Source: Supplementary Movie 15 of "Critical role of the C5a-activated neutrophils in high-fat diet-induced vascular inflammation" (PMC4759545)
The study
The authors use intravital fluorescence microscopy of the femoral artery in living, anaesthetised mice to ask how a high-fat diet affects leukocyte behaviour at the vessel surface, and test whether complement component C5a, neutrophils and the chemokine MCP-1 are involved.

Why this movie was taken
It is the treated case of a receptor-blocking test; a separate movie shows vehicle (PBS). A male wild-type C57BL/6 mouse on a high-fat diet (1.25% cholesterol, 20% fat) from 7 weeks of age received a C5a-receptor antagonist (0.3 mg/kg/day, intraperitoneal) and was imaged at 4 weeks. Rhodamine 6G, a fluorescent dye used to make leukocytes visible, was injected into the right femoral vein; the left femoral artery was viewed at the level of the epigastric branch with a 20× water-immersion objective. Single greyscale panel, with no labels, clock or scale bar. The methods state 1 min recordings at 5 frames per second; this file has 61 frames, so its exact frame interval is unsure.

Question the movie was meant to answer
With the C5a receptor blocked, do leukocytes roll along or adhere to the artery surface in a mouse on this diet, and how many?

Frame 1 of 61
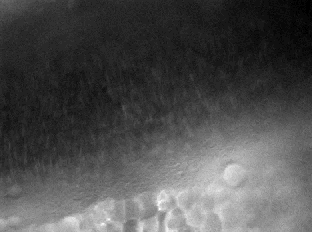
The femoral artery crosses the field obliquely as the broad dark band, bordered by brighter perivascular tissue in which large, closely packed, rounded cells are most likely adipocytes. Faint short streaks run across the vessel's long axis, as expected of circumferential smooth muscle in the arterial wall, although a single frame cannot confirm that. Inside, endothelium faces fast, high-shear blood, and a healthy artery normally captures few leukocytes. In inflamed vessels, selectins let leukocytes tether and roll, then chemokines and activators such as C5a switch on their integrins so that they arrest. C5a acting through its receptor can prime neutrophils and may also activate endothelium; the experiment asks whether blocking that receptor prevents diet-induced recruitment after four weeks of high-fat feeding.

Rhodamine 6G enters leukocyte mitochondria but also stains other cells, so brightness alone does not identify a leukocyte. In this frame the artery surface carries no distinct, compact bright cell that I can call adherent. The solitary round body beside the vessel matches the neighbouring adipocytes in size, far too big for a leukocyte, and is probably a lone fat cell. Rolling cannot be judged without motion, and free-flowing cells may pass too fast to resolve, so the surface only appears quiet so far.

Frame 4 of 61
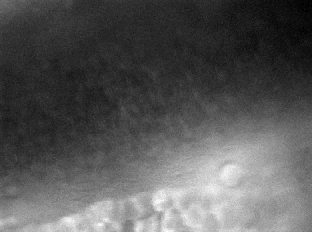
The artery and its surroundings move as one piece by frame 4, and no leukocyte is seen rolling or arresting on its surface. The packed adipocytes and the lone round cell shift together by a small fraction of a cell's width, while their outlines and the wall's streaks soften. Breathing or the arterial pulse is probably carrying the tissue along the vessel and partly out of focus. A rolling leukocyte would instead travel relative to these landmarks.

Outside the artery, something does travel. A diffuse bright patch appears among the adipocytes at frame 2, and at frame 3 a compact bright body lies farther along the fat's border, away from the lone cell; only a faint trace remains at frame 4. A stained blood cell, probably a leukocyte, moving through a small perivascular vessel would do this.

The clearest cross-wise streaks stay fixed to the tissue as they soften, which fits smooth muscle in the wall. The overall brightening is probably display scaling as sharp highlights blur, so it is not evidence of dye uptake. The blur could hide a dim adherent cell, so the quiet is provisional and does not yet show an effect of C5a-receptor blockade.

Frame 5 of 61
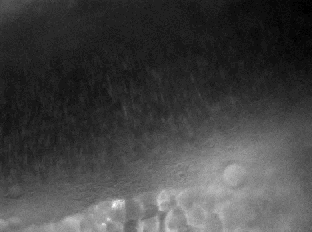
The arterial wall settles back into focus, and still no leukocyte can be seen rolling or held on its surface. The adipocytes and the lone round cell regain crisp outlines and shift together by a fraction of a cell's width. This fits breathing or the pulse moving the tissue, though one swing cannot tell the two apart. The cross-wise streaks return, displaced by about as much as the adipocytes, which strengthens the reading of wall-anchored structures, probably circumferential smooth muscle stained by rhodamine 6G.

The main event lies in the fat. The travelling bright body has moved farther along the adipocytes' border and is now compact and by far the brightest new object in view, less than half the lone fat cell's width. Its size and progress suit a rhodamine-stained leukocyte in a small vessel, pausing or passing a bend there. It would not count as arterial recruitment, but it suggests the dye has labelled circulating cells.

Everything else looks darker at once, artery and fat alike. That is probably the display rescaling to this bright body, since dye clearance could not act so fast. With the wall sharper, a similarly stained cell on the artery should be visible; rare or brief contacts remain possible.

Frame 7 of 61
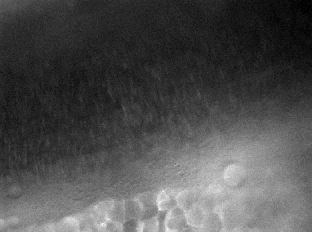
The artery's surface still carries no leukocyte that I can see rolling or adhering. The same prominent cross-wise streak in the wall returns to almost the same place while blood flows past, again fitting fixed circumferential smooth muscle.

Blood flow itself can just be made out: at frame 7 a faint, very long streak runs along the artery, across the grain of the smooth muscle and many times longer than a cell. It is probably stained blood cells smeared by their speed within one exposure, and a rolling leukocyte would instead look compact and advance by small steps.

Outside the artery, the bright body holds its place at the adipocytes' border through frame 6 and has left it by frame 7, when a thin, faint track leads away from that spot deeper into the fat. The body therefore seems to pause and then move on, as a leukocyte would in a small perivascular vessel; a glint on the fat would not leave such a track. It does not count as recruitment to the arterial surface, and this short interval cannot show whether C5a-receptor blockade is responsible for the quiet.

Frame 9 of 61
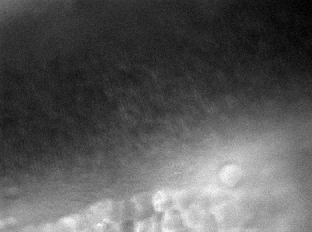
The tissue swings a second time, carrying artery and fat together, and no leukocyte can be seen rolling or adhering on the artery's surface. The movement starts gently, with the wall's streaks softening slightly while the adipocytes barely shift. Then the adipocytes and the lone round cell move the same way by roughly a tenth of that cell's width, and their borders soften.

This repeats the movement seen five frames earlier, so it is probably rhythmic. If the recording runs near five frames per second, a cycle of about one second suits breathing under anaesthesia better than a mouse pulse of several beats per second. In related femoral-artery work the mice were ventilated through a tracheotomy (PMC4732655), so a ventilator could be setting the rhythm. Undersampling of the pulse could still mimic it.

The smooth-muscle-like streaks lose about a quarter of their contrast, so a very dim adherent cell could be missed here, though a cell as bright as the one that crossed the fat should not be. This moment adds little evidence about C5a-receptor blockade.

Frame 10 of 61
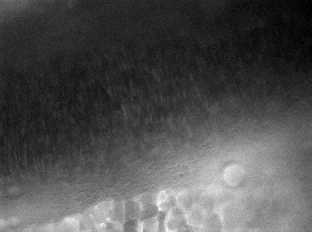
The artery and its surrounding fat swing back to rest within one frame, and the sharper wall still shows no leukocyte rolling or adhering. The lone round cell and the packed adipocytes return together by roughly a tenth of that cell's width. Recovery again comes about five frames after the last one, and a brief jolt followed by a longer still phase resembles breathing under anaesthesia, though the uncertain frame interval still leaves an undersampled pulse possible.

The cross-wise streaks reappear across the artery, again fitting smooth muscle fixed in the wall. Between artery and fat, a fine rippled texture sharpens, running roughly along the vessel, so a different layer is probably in view here. Wavy adventitial connective tissue is a plausible source, but rhodamine 6G does not identify it.

A bright, compact adherent cell should stand out better now than in the blur. Its absence extends the quiet period, but without the vehicle movie it cannot be credited to C5a-receptor blockade.

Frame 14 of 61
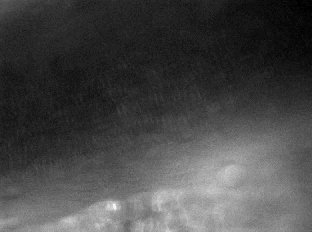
A second bright body, probably another leukocyte, follows the same route along the adipocytes' border, while the artery beside it shows no leukocyte visibly rolling or adhering. It is first seen on the border at frame 11, advances away from the lone fat cell at frames 12 and 13, and sits where the earlier body paused at frame 14. Most of this travel happens while the tissue is at rest, so the swing did not produce it. A shared path in the same direction suits blood flow through a small perivascular vessel far better than a glint.

The artery and fat stay almost still until frame 13, then a third swing begins. At frame 14 the lone cell and the packed adipocytes lose their borders and the cell looks doubled, as if it moved during the exposure, while the wall's streaks lose about half their contrast. Strong softening has now come at frames 4, 9 and 14, which strengthens breathing as the likely driver, though an undersampled pulse remains possible.

During the rest, a bright cell held on the artery should have persisted in place; none did. Faint streaks along the artery, best seen at frame 11, probably come from fast-flowing cells, not rollers. The quiet surface alone does not show that C5a-receptor blockade caused it.

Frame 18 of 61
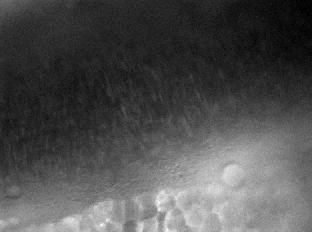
The artery returns to its resting position by the next frame and then stays almost still, and no leukocyte is seen rolling or arresting on its surface. The lone round cell and the packed adipocytes recover sharp borders and hold their places through four successive frames, so a long rest again follows a brief jolt, as expected for breathing under anaesthesia. The smooth-muscle-like streaks stay equally clear throughout this rest, with no visible pulsation of the wall on its own.

The bright body in the fat outlasts the swing. It is still paused at the adipocytes' border at frame 15, then leaves along a short, curved track at frame 16, and the border is empty by frame 17. The earlier body left by the same exit, which again suits leukocytes passing through one small perivascular vessel. This traffic is not arterial recruitment, but it suggests that stained cells circulate while the artery beside them captures none that I can see.

A fainter rounded body also keeps its place beside the artery. It lies outside the dark vessel band and looks too large for a leukocyte, so it is probably another fat cell and should not be counted as adherent.

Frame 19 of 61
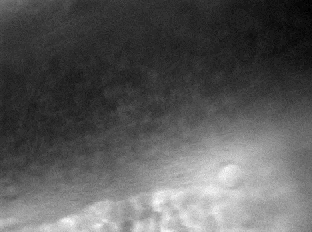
Breathing, the likely driver, jolts the artery and its fat a fourth time, and no leukocyte is visibly rolling or held on the surface. The lone fat cell and the packed adipocytes shift together by roughly an eighth of that cell's width, in the same direction as before, and their borders smear. Softening has now come at frames 4, 9, 14 and 19, a strikingly even interval. That would be about 60 breaths per minute if the recording runs at five frames per second, plausible under anaesthesia, though an undersampled pulse could still produce it.

The smooth-muscle-like streaks lose about a third of their contrast in a single frame, and the rippled, possibly adventitial, texture largely fades too. The wall and the tissue around it therefore probably leave focus, or smear, together. The fainter rounded body beside the artery also blurs and moves with the tissue, supporting a fixed perivascular cell rather than a rolling one.

A dim adherent leukocyte could be missed now, so this frame adds little about C5a-receptor blockade.

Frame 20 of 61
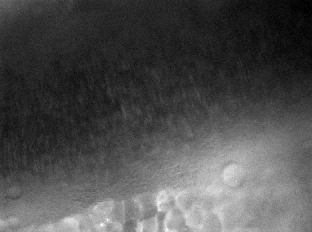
The artery and its fat spring back to rest within one frame of the fourth jolt, and the refocused wall again shows no leukocyte rolling or adhering. The lone fat cell and packed adipocytes return together by roughly an eighth of that cell's width. This quick recovery repeats the earlier cycles and fits the relaxation after a breath, though an undersampled pulse is still possible.

The cross-wise streaks re-emerge over much of the artery, as expected if the focal plane has returned to the smooth muscle layer. A mouse femoral artery's wall is thin, so endothelium on the near side probably lies close to this plane, and a well-stained adherent leukocyte there should show as a compact bright body. None does, making this a more useful negative than the blurred frame before it. A faint streak running along the vessel, much longer than a cell, is probably a free-flowing cell smeared by its speed.

The far wall remains poorly sampled, and the quiet cannot by itself be attributed to C5a-receptor blockade.

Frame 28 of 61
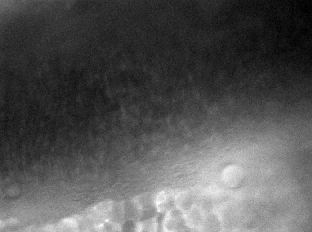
The artery rides through a fifth breath-like swing and begins another, with no leukocyte visibly rolling or adhering. At frame 24 the lone fat cell and adipocytes shift together by roughly a ninth of that cell's width, then recover by the next frame. This time their borders and the wall streaks stay legible, so the tissue was probably caught near a turning point. Some of the earlier blur was therefore probably movement during exposure, not only loss of focus. By frame 28 the streaks have softened slightly and the fat has begun to shift, so the cycle is perhaps a little shorter than five frames.

A third, dimmer bright body visits the adipocytes' border. It appears at frame 23 at the same pausing place as the earlier two, stays there through frame 25, and by frame 26 only a faint trace marks the usual exit. A second, smaller bright spot shows briefly at frame 23 elsewhere on the border. Both are probably blood cells, perhaps leukocytes, in small perivascular vessels, since the pause outlasts a tissue swing.

Faint streaks along the artery come and go from frame to frame, as fast blood flow would leave. None is compact or slow enough to be a roller. The quiet period lengthens, without proving that C5a-receptor blockade caused it.

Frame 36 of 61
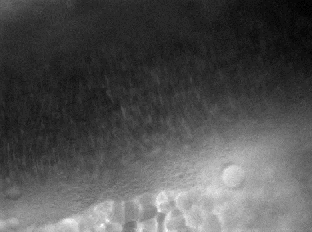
The artery passes through two more breath-like swings and returns to rest each time, with no leukocyte visibly rolling or adhering. At frame 29 the lone fat cell and packed adipocytes shift and smear together. By frame 31 they are back, and at frame 33 they have shifted again by roughly a seventh of that cell's width. This time their outlines stay fairly clear while the wall's streaks soften. Displacement arriving this early supports a cycle slightly under five frames, still consistent with breathing, although an undersampled pulse remains possible.

Blood flow in the lumen shows best here. At frames 31 and 32 faint lines, many cell lengths long, run along the vessel, and their positions differ in each frame. They lie across the grain of the smooth muscle and are too regular in direction to be noise, so they are probably free-flowing stained cells smeared by speed. A roller would be compact and reappear a little farther along, and none does.

By frame 36 the cross-wise streaks are crisp again, and the most prominent one has kept its place, as expected of smooth muscle fixed in the wall. Flow is therefore brisk over a surface that captures no visible cell, but that alone does not show an effect of C5a-receptor blockade.

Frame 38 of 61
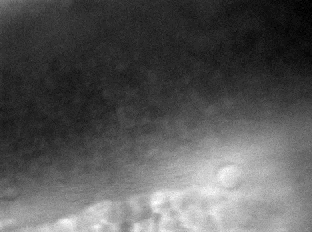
The artery is carried through another breath-like swing, and no leukocyte can be seen rolling or adhering before or during it. At frame 37 the vessel is still at rest. The cross-wise streaks, probably smooth muscle, are crisp and in the same places as at frame 36, so a compact bright cell held near this layer should have shown up in both frames, and none did.

By frame 38 the lone fat cell, the packed adipocytes and the fainter rounded body have all shifted the same way, by roughly a sixth of the lone cell's width, the largest swing so far. The streaks and the rippled, possibly adventitial, texture fade strongly. This displacement comes five frames after the one at frame 33, keeping the average cycle just under five frames. That regularity suits breathing, though an undersampled pulse remains possible.

The blurred wall now gives little evidence about adhesion. The sharp rest before it adds modestly to the quiet record, without showing that C5a-receptor blockade is the cause.

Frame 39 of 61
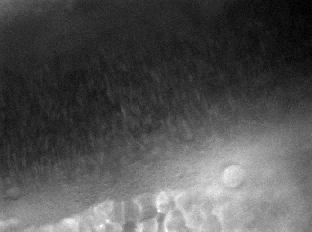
The artery and its fat spring back within one frame of the latest jolt, and the refocused wall again carries no leukocyte that I can see rolling or adhering. The lone fat cell, the packed adipocytes and the fainter rounded body move back together by roughly a sixth of the lone cell's width, with no compact cell travelling independently along the vessel. This abrupt recovery again fits tissue relaxing after a breath, though an undersampled pulse remains possible.

The cross-wise streaks, probably smooth muscle, reappear across much of the artery; they are slender and aligned, unlike the compact body expected of an adherent leukocyte. Small bright points also sharpen at the borders between adipocytes. They could be stained stromal or capillary cells, or just glints, but they lie in the fat and would not count as arterial recruitment.

This is another usable negative for the wall layer in focus, but it does not show that C5a-receptor blockade caused the quiet.

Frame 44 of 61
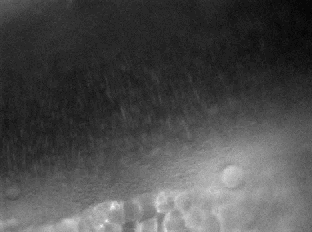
Another bright body, probably a leukocyte, passes along the adipocytes' border, while the artery beside it shows none rolling. A diffuse glow lies among the adipocytes at frames 40 and 41, becomes a smear along the border at frame 42, and reaches the familiar pausing place at frame 43, where it is compact and bright at frame 44. It takes the route and direction of the earlier bodies, and much of its travel falls in the artery's rest. Flow in one small perivascular vessel explains this better than a glint.

The artery rests through frame 42, takes another breath-like jolt at frame 43 and is nearly back at frame 44. The lone fat cell and the packed adipocytes shift together by about a ninth of that cell's width, while the streaks, probably smooth muscle, soften and then return. Coming five frames after the last jolt, this again suits breathing, though an undersampled pulse remains possible.

A faint, roundish patch near the fat-side margin of the dark vessel band keeps its place among the streaks. It is dim and ill-defined, much like other fixed mottling in the wall, so I would not count it as adherent. The passing cell says nothing by itself about C5a-receptor blockade, but it shows what a stained cell would look like.

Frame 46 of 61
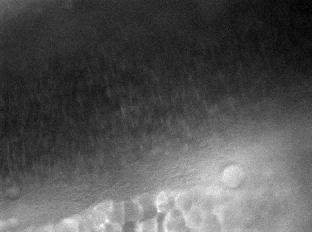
The artery rests between breath-like jolts here, and no leukocyte is seen rolling or newly arresting on its surface. The lone fat cell and the packed adipocytes barely move, and the cross-wise streaks, probably smooth muscle, keep the same contrast through frame 46. The wall therefore shows no pulsation of its own that I can detect, and the rippled, possibly adventitial, texture stays clear.

The bright body in the fat stays paused at the adipocytes' border through frame 45 and has gone by frame 46, leaving a thin, curved trace along the same exit as its predecessors, while the neighbouring adipocytes hold still. A leukocyte leaving through a small perivascular vessel remains the best explanation.

At frame 45 one small, dim spot also shows within the artery, toward the side away from the fat. It is absent from the frames on either side, so it is neither adherent nor a followable roller; a passing cell or noise could explain it. Faint streaks along the vessel at frame 46 again suggest fast-flowing cells. None of this by itself tests C5a-receptor blockade.

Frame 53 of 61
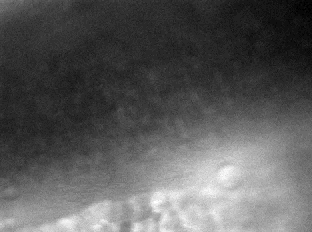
The artery goes through two more breath-like swings, at frames 48 and 53, with no leukocyte visibly rolling or arresting on its surface. Both carry the lone fat cell, the packed adipocytes and the fainter rounded body together by roughly a seventh of the lone cell's width, and in both the wall's streaks lose a quarter to a third of their contrast. Swings at frames 33, 38, 43, 48 and 53 are evenly spaced, still suiting breathing, though an undersampled pulse would look the same.

Between swings, the probable smooth-muscle streaks return, especially crisp at frames 49 and 52, with the most prominent one still in place. No compact bright cell appears among them, so the quiet record lengthens for the layer in focus. Faint lines along the vessel at frames 49 and 50 change from frame to frame, as expected of fast-flowing cells; one broader, short smear at frame 50 is gone at the next frame, so it was not held at the wall.

At frame 53 only dim mottling remains in the artery, probably blurred wall texture rather than newly attached cells. This still does not show that C5a-receptor blockade caused the quiet.

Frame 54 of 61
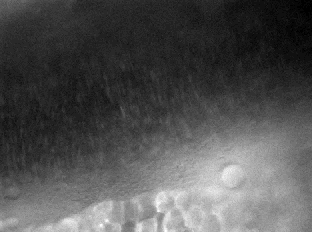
The artery and its fat spring back within one frame of the jolt at frame 53, and the refocused wall again carries no leukocyte that I can see adhering. The lone fat cell, the packed adipocytes and the fainter rounded body return together by roughly a seventh of the lone cell's width. This again fits the tissue relaxing after a breath, though an undersampled pulse remains possible.

The dim mottling in the artery at frame 53 gives way to slender cross-wise streaks, including the most prominent one near its usual resting place. That supports reading the mottling as blurred wall, probably smooth muscle, and not as newly attached cells, which should have sharpened into compact bright bodies.

No compact cell is displaced along the vessel independently of the tissue; only faint, long lines of probable fast flow run that way. The frame adds another usable negative for the layer in focus, without showing that C5a-receptor blockade caused it.

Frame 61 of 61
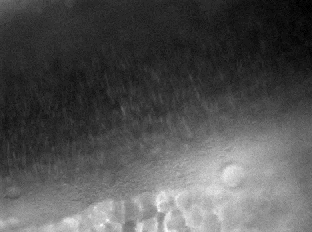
The artery ends the recording with no leukocyte I can confidently call rolling or adherent. It rests through frame 56, and another swing is caught at frame 57: the lone fat cell barely shifts, but fat borders soften and the probable smooth-muscle streaks lose about a quarter of their contrast. The streaks are back at frame 59 and crisp at frame 61, the most prominent one still in place, with no compact bright cell among them. Long, faint lines along the vessel, clear at frames 57 and 61, probably mark blood cells flowing past too fast to interact.

One caution on my earlier breathing rate: 61 frames could also be a one-minute recording thinned to one frame per second. A five-frame rhythm would then take about five seconds, slow for mouse breathing and perhaps an undersampling artefact, and fast rollers would be easier to miss. Adhesion is safer to judge: related work counts a cell that stays put for at least three seconds (PMC4732655), and no such cell appears at either frame rate.

My count is zero for the layer in focus. Stained cells did cross the fat beside it, so missing dye is an unlikely explanation. This is the quiet surface expected if C5a-receptor signalling drives recruitment, but only comparison with the vehicle movie and further mice can test that.

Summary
In an inflamed artery, endothelial selectins slow passing leukocytes into rolling, then chemokines and activators such as C5a switch on their integrins so that they arrest. Here, with the C5a receptor blocked, the femoral artery showed no leukocyte I could confidently call rolling or adherent in 61 frames (about 12 s at five frames per second, or a minute if thinned to one).

Blood kept moving: faint lines many cell lengths long ran along the artery and changed from frame to frame, probably fast-flowing cells smeared by speed. In the fat beside it, compact bright bodies, probably leukocytes in a small vessel, repeatedly took one route along the adipocytes' border, paused, and left (frames 2–7, 11–16, 23–26 and 40–46).

Artery, adipocytes and a lone round cell, probably also fat, also swung together at about frames 4, 9, 14, 19, 24, 28–29, 33, 38, 43, 48, 53 and 57, by up to a sixth of the lone cell's width. This is probably breathing, which a ventilator drives in related work (PMC4732655), though an undersampled pulse could look alike. The artery showed no obvious constriction or dilation.

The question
My count is zero rolling and zero adherent leukocytes on the wall layer in focus, so the movie answers for this mouse and field. The best evidence is the sharp resting frames (such as 10, 20, 36–37, 49, 52 and 61), where a compact, bright cell should have stood out. Dim, fixed mottling near the fat-side margin looks like wall texture, and one dim spot in the artery lasted only frame 45.

The stained bodies in the fat suggest that labelling worked. In the PBS vehicle movie (Movie 16), compact bright cells appear on the artery throughout, some sliding along it over several frames and one holding its place. The contrast fits C5a-receptor signalling promoting recruitment, but it compares one field per treatment, and cause needs more mice. Brief contacts during swings, and the far wall, remain poorly sampled.

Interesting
First, the cross-wise streaks persist at fixed positions, soften with the swings and keep a nearly steady contrast at rest. They are probably smooth muscle stained by rhodamine 6G (fairly confident). A smooth-muscle reporter mouse would test this.

Second, bright bodies traverse the perivascular fat while the artery beside it holds none. They are probably leukocytes in one small vessel (fairly confident), and the repeated pause may be a bend or a narrow stretch (low confidence). Labelling leukocytes with anti-CD45 and endothelium with anti-CD31 would test both.

Third, adipocytes lie close beside the artery. In other work, adipose tissue transplanted around one femoral artery increased leukocyte adhesion in the opposite femoral artery, and its stromal fraction expressed MCP-1 (PMC3098847), so fat might influence recruitment here; the movie shows only proximity (speculative). Measuring MCP-1 and leukocytes in this fat, with and without the antagonist, would test it.

